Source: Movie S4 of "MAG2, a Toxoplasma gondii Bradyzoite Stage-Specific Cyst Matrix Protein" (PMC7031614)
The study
The authors study MAG2, an antigen of cysts formed by bradyzoites, the slow-growing latent stage of the parasite. They knock out the gene, tag proteins with fluorophores, and use fluorescence recovery after photobleaching (FRAP) to measure how proteins move inside cysts.

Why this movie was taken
It is a representative FRAP experiment on an in vitro cyst of Pru-strain parasites lacking MAG2, grown in human foreskin fibroblasts and induced to bradyzoites for 4 days. Another antigen, MAG1, is tagged at its own locus with mScarlet (red). Green is GFP in the parasite cytosol, driven by the bradyzoite LDH2 promoter and used as a soluble, mobile control. Panels: red left, green middle, merge right. The purple circle marks the bleached area. Protocol: three images before bleaching, bleaching at 488 and 561 nm, then an image every 2 s for about 1 min, at 37°C. The printed clock is in seconds; whether 0.00 s precedes the bleach is not stated. No scale is given.

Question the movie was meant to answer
Without MAG2, how much and how fast does MAG1-mScarlet signal return to the bleached area, compared with GFP?

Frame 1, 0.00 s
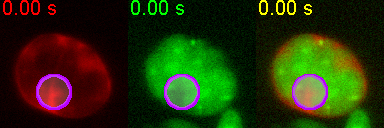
This is a tissue cyst grown in a fibroblast: a parasitophorous vacuole packed with bradyzoites, whose membrane the parasites have modified into a cyst wall. Bradyzoites secrete proteins such as MAG1 into the matrix between them and toward the wall, so MAG1-mScarlet reports the extracellular compartment. GFP, expressed from the LDH2 promoter, stays in the parasite cytosol and confirms that these cells have entered the bradyzoite program.

The two markers are largely complementary here. MAG1 outlines the cyst edge and collects in patches, including a streak running inward from the wall within the circle, while GFP fills the interior and is weaker where MAG1 is strongest. The streak is probably a matrix-filled gap between parasites, whose individual outlines are not resolved.

Bleaching will ask whether MAG1 in this pocket exchanges with MAG1 elsewhere or is held in place, and whether losing MAG2 changes that; this movie alone has no MAG2-positive comparison. GFP should refill by diffusion, but only from unbleached cytosol in the same parasite or in parasites connected to it.

The strong MAG1 streak suggests the region is not yet bleached, although the pale overlay inside the circle prevents direct comparison of brightness with the surroundings.

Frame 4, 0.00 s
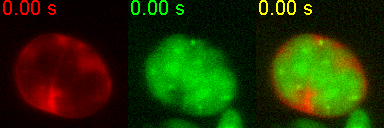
The cyst has not changed: the clock still reads 0.00 s and only the overlay has gone, but the target pocket can now be compared with its surroundings. MAG1 there is the brightest in the cyst, a dense streak rooted at the wall with a broader patch beside it, so the earlier inference that this region is not yet bleached now looks firmer.

GFP is dimmest in part of this same pocket. Bleaching with both lasers should have dimmed MAG1 too, so the GFP gap is better explained by few parasite bodies here, with secreted matrix filling the space. A fainter MAG1 line continues from the streak deeper into the cyst, probably a thin matrix seam between groups of parasites. If so, it and the matrix along the wall are possible routes for unbleached MAG1 to enter, provided MAG1 is mobile. The GFP control will depend on the cytosol around this gap.

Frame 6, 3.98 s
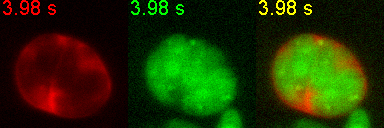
The cyst holds a steady state over these 4 s. The MAG1 streak, the patch beside it and the fainter inward seam keep their shape and brightness, and the GFP gap in the same pocket neither fills nor deepens. The three time points, 0.00, 1.98 and 3.98 s, match the three pre-bleach images in the protocol, so this is very probably the baseline, with the bleach still to come.

The stable GFP gap supports the earlier reading that few parasite bodies lie there: freely diffusing GFP depleted by a bleach would be expected to at least partly refill within seconds, if unbleached cytosol were available.

A constant MAG1 pattern does not mean that MAG1 is fixed. Individual molecules could be exchanging through the matrix while gains and losses balance, and only bleaching can separate that from a protein held in place. The parasites also do not visibly shift, so movement of the bodies should confound the recovery little, at least on this timescale.

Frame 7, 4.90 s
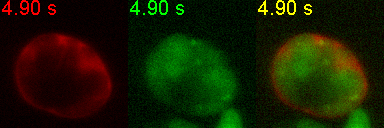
The bleach has now happened, which confirms the three earlier images as baseline. Within 0.92 s the MAG1 streak and its neighbouring patch lose over nine tenths of their signal and the inward seam fades, leaving a thin MAG1 line along the adjacent wall. The cyst outline is unchanged, so fluorophore destruction explains the loss, not movement or disassembly of the matrix. The loss is graded: MAG1 between the parasites just outside the circle also drops by more than half, while the patch on the opposite wall loses only about 6% and could supply recovery if MAG1 is mobile. Bleaching light spreading above and below the focal plane probably explains much of this halo, though some exchange during the bleach would look similar.

GFP falls more widely: deepest around the pocket, but also by about 40% far from it. The GFP-positive bodies outside the cyst dim too, by about a fifth, so part of the fall is not transport; stray 488 nm light or a reversible GFP dark state could cause it. The larger drop inside the cyst probably adds mixing of bleached GFP through parasite cytosol. Other work found that bradyzoites in early in vitro cysts are connected two by two, less than tachyzoites are (PMC5477499), so direct sharing across the whole cyst would be surprising. The persistence of distant MAG1 suggests slower exchange, but recovery has yet to be seen.

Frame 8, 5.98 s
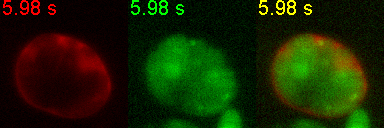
The parasites' GFP and the secreted MAG1 now part ways. Within 1.08 s GFP brightens across most of the cyst and about doubles in the bleached circle, while MAG1 shows no clear return: the streak and patch stay absent, with less than 4% of the lost signal back, and the rest of the wall and matrix look the same.

Part of the GFP rise is not delivery of new protein. The GFP-positive bodies outside the cyst also regain about a fifth, returning almost to their starting level, and they share no cytosol with the bleached parasites. Recovery from a reversible dark state is a known source of false recovery with GFP (PMC4169462); a brief change in 488 nm excitation or detection would look the same. The rise in cyst regions far from the pocket is little larger than this, so much of it may have the same cause. Around the pocket the rise is much stronger, so there unbleached GFP has probably also entered, from the rest of the same parasites above and below the focal plane or from a connected partner, though molecules closest to the bleaching beam could also be the most dark-state-rich. The pocket remains dimmest, as expected where few parasites lie.

MAG1 exchanges little on this timescale, but one second cannot distinguish slow from immobile.

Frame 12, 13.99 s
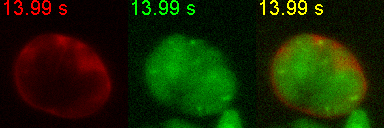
GFP keeps redistributing through the parasites while MAG1 stays put. Over these 8 s the bright GFP focus on the far side of the cyst loses about a tenth of its signal, while the parasite bodies flanking the bleached pocket gain about 15 to 20%, and GFP summed over the cyst stays almost level. Loss at the unbleached side matched by gain near the bleach is what net movement of soluble GFP through cytosol would give, and it cannot be explained by GFP simply switching back on. Its slowness, many seconds instead of a fraction of one, suggests narrow passages, possibly between connected parasites, although slight shifts of bodies in and out of focus could contribute. The pocket itself remains the dimmest part, as it was before bleaching.

MAG1 shows no clear return about 9 s after the bleach: the streak and patch are still missing, and the bright unbleached patch on the opposite wall keeps its shape instead of spreading. A secreted protein free in the matrix should have exchanged visibly by now: in the companion cyst that secretes mScarlet on a signal peptide alone, about a fifth of the lost signal returned within roughly a second. MAG1 is therefore probably bound to matrix or held in a dense gel. If so, MAG2 is not needed for that retention, though slow recovery remains possible.

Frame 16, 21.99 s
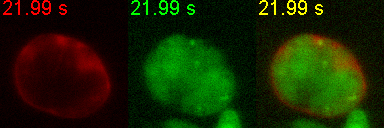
The parasites are still exchanging GFP, while the bleached pocket stays empty of MAG1. About 17 s after the bleach, the streak and patch have not returned, only about 5% of the lost signal is back, and the pocket shows no rim of MAG1 filling inward from its edges, the pattern expected if diffusing protein were arriving. The unbleached patch on the opposite wall keeps its shape and all but a few per cent of its brightness, so imaging losses are unlikely to hide a substantial recovery. This strengthens the case for MAG1 held in bound or gel-like matrix without MAG2. A remaining alternative is that packed parasites block the route into the pocket, so that MAG1 could be locally mobile but cut off from supply.

GFP continues to even out over these 8 s: the body beside the pocket gains about another 10% and the far-side focus loses about 7%, with the cyst total unchanged. Transfer toward the bleached side therefore continues but is slowing. The pocket's remaining GFP gap has about the same depth relative to the rest of the cyst as before the bleach, so it probably reflects few parasites rather than failed GFP recovery.

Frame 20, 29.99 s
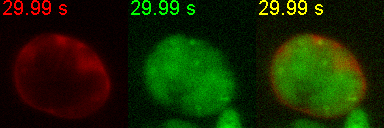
The cyst changes only slightly over another 8 s. MAG1 remains absent from the bleached pocket about 25 s after the bleach, with no streak, patch or inward-moving front. The unbleached patch on the opposite wall keeps its shape while dimming slowly, now about a tenth below its level just after the bleach; other unbleached MAG1 patches dim by a similar fraction, which points to imaging loss and not to MAG1 leaving for the pocket. This favours a largely immobile MAG1 pool over a slow one, although a small recovery could be lost in the noise, and blocked access to the pocket remains possible.

Parasite GFP is in the tail of its redistribution: the body beside the pocket gains about 4% more and the far-side focus loses about 3%. A few small GFP points stay in place while the surrounding cytosol evens out, and one that lay inside the bleached circle has not stood out again although GFP around it has risen. They are probably small enclosed bodies or parasite parts that do not mix freely with the rest, though the frames cannot identify them.

GFP is a limited control here: it shows that soluble protein moves within parasite cytosol, but does not test how freely a protein could diffuse through the extracellular matrix that holds MAG1.

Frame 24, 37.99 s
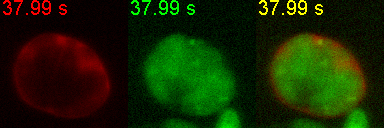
The cyst is close to its post-bleach steady state. About 33 s after the bleach, MAG1 has still not rebuilt the streak or patch. The unbleached patch on the opposite wall does not spread, but it is now about 12% dimmer than just after the bleach, in step with other unbleached MAG1 sites, so imaging loss is the likely cause. That loss is far too small to hide a large return to the pocket. Each further frame without recovery makes slow exchange of a large mobile pool less likely, and fits MAG1 being anchored in the matrix even without MAG2. A small mobile fraction, a few per cent of the lost signal, would be hard to tell from background.

Parasite GFP keeps the same broad pattern, with the gap still in the pocket. The body beside the pocket and the far-side focus still shift toward each other by about 3% each, so mixing is nearing completion. The small GFP points flicker but keep their places and, within noise, their contrast with the surrounding cytosol, so they still look like structures that do not simply even out.

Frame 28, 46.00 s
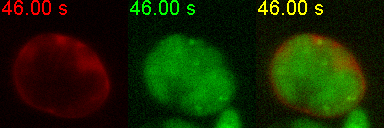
The cyst remains in its post-bleach steady state, with MAG1 still not exchanging into the bleached pocket about 41 s after the bleach. The streak and patch are absent, no front advances from the pocket's edges, and the unbleached patch on the opposite wall keeps its shape. This continues to favour a largely immobile MAG1 pool in the matrix without MAG2, but does not exclude a small mobile fraction or blocked access to the pocket.

GFP in the parasite cytosol keeps its broad pattern, including the gap in the pocket; the body beside the pocket has stopped brightening clearly, and only the far-side focus still softens slightly, so the slow levelling is essentially over. The small GFP points remain distinct in the same places. Their persistence again fits small structures or parasite parts that hold GFP without mixing freely, though their identity is unresolved.

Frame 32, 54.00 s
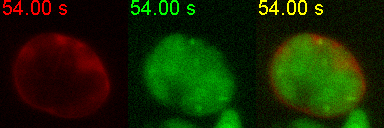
The cyst shows no new change: about 49 s after the bleach, the MAG1 streak and patch are still missing from the pocket, and the unbleached patch on the opposite wall keeps its sharp extent, though it is about 16% dimmer than just after the bleach. With the recording almost over, most of the MAG1 visible in this MAG2-deficient cyst is probably held in the matrix on the scale of a minute, so strong retention is possible without MAG2. Slower remodelling over minutes to hours remains untested.

The lack of return also says something about supply. Bradyzoites could in principle refill the pocket by secreting stored, already fluorescent MAG1, but no visible amount arrives, so secretion into this pocket is either slow or too small to detect here.

Parasite GFP stays level apart from flicker, with the gap in the pocket and the small points in place, consistent with its mixing having run its course over roughly the first half minute after the bleach.

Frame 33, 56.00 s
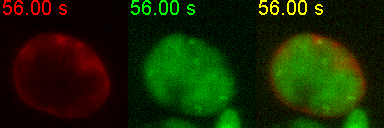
The cyst does not visibly change over these 2 s. About 51 s after the bleach, MAG1 has still not rebuilt the streak or patch in the pocket, while the MAG1-rich matrix on the opposite wall keeps its shape. Parasite GFP stays nearly level with the gap in the pocket, and the small differences in its points are no larger than flicker.

At close to a minute, the two compartments behave differently: about 45% of the GFP signal lost from the circle has returned, partly as an immediate rebound and partly through slower levelling between parasites, whereas only about 7% of the lost MAG1 signal is back and no structure has reformed. Without MAG2, MAG1 is therefore probably still anchored, perhaps by binding other matrix proteins or by a dense gel. Whether MAG2 modestly changes the mobile fraction needs intensity curves from several cysts, including MAG2-positive ones.

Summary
This cyst has two compartments: bradyzoite cytosol, reported by GFP, and secreted matrix and wall, reported by MAG1-mScarlet. Before the bleach (0.00–3.98 s) both were stable. MAG1 formed a streak and patch near the wall where GFP was weak, probably a matrix-filled pocket with few parasites.

By 4.90 s the bleach had removed about nine tenths of the MAG1 signal in the circle, with a fading halo of loss around it, while MAG1 on the opposite wall persisted. GFP fell across the whole cyst, and GFP-positive bodies outside it dimmed by about a fifth. By 5.98 s GFP had rebounded widely, and the outside bodies had nearly recovered too, so part of this first step was not transport. From then until about 35 s GFP fell in the brightest far-side parasites and rose beside the pocket while the cyst total stayed level, which shows net redistribution. It ended about a third below its starting level, as expected if bleaching destroyed part of a finite pool.

MAG1 never rebuilt its streak or patch by 56.00 s. Its unbleached patch kept its shape and dimmed by about 18%, like other unbleached MAG1 sites, probably from imaging. Mobile cytosol therefore coexisted with a matrix in which most MAG1 appeared held in place.

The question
Without MAG2, only about 7% of the MAG1 signal lost from the circle was back by the end (compare 0.00, 4.90, 21.99 and 56.00 s), some of it possibly spill-over from GFP, so no reliable recovery rate can be given. About 45% of the lost GFP signal returned: about 30% by 5.98 s, the rest with a time constant of roughly 12 s. The contrast supports a largely immobile MAG1 pool.

GFP tests cytosol, not matrix, but a companion cyst secreting mScarlet on a signal peptide alone does test the secreted compartment: about a fifth of its lost signal returned within about a second, and its bleach loss spread through the cyst. Free protein can thus move where MAG1 does not. A companion MAG1-mScarlet cyst, not described as lacking MAG2, regained about 9%, similar to this one. With one cyst of each, a modest effect of MAG2 cannot be judged; that needs corrected curves from many cysts.

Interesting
1. GFP dimmed and rebounded far beyond the bleached pocket, then levelled across the cyst over tens of seconds. Other work found bradyzoites connected two by two in early in vitro cysts and disconnected later (PMC5477499), so slow levelling might reflect such narrow links or long parasites crossing the plane. Confidence is low to moderate, because the outside bodies also dipped and recovered, so a reversible GFP dark state (PMC4169462) or stray light contributed, and focus shifts are possible. Repeated bleaching of one parasite, with membranes labelled and fixed cysts as controls, would test for loss in its neighbours.

2. MAG1 was concentrated in certain pockets and wall patches. The matrix may have local domains, set by where parasites secrete or leave space. The unevenness is clear, its cause a guess. Three-dimensional imaging with parasite-surface and other matrix markers, followed over days in cysts with and without MAG2, would help. Bleaching half of one patch would separate local binding from blocked access.

3. Small GFP points kept their positions as surrounding GFP levelled, and one inside the bleached circle did not stand out again when GFP around it rose. They could be enclosed parasite remnants, residual bodies or parasite parts seen end-on. Persistence is fairly clear, poor mixing rests on one point, and identity is unknown. Bleaching single points would test exchange with cytosol, and correlative electron microscopy could identify them.

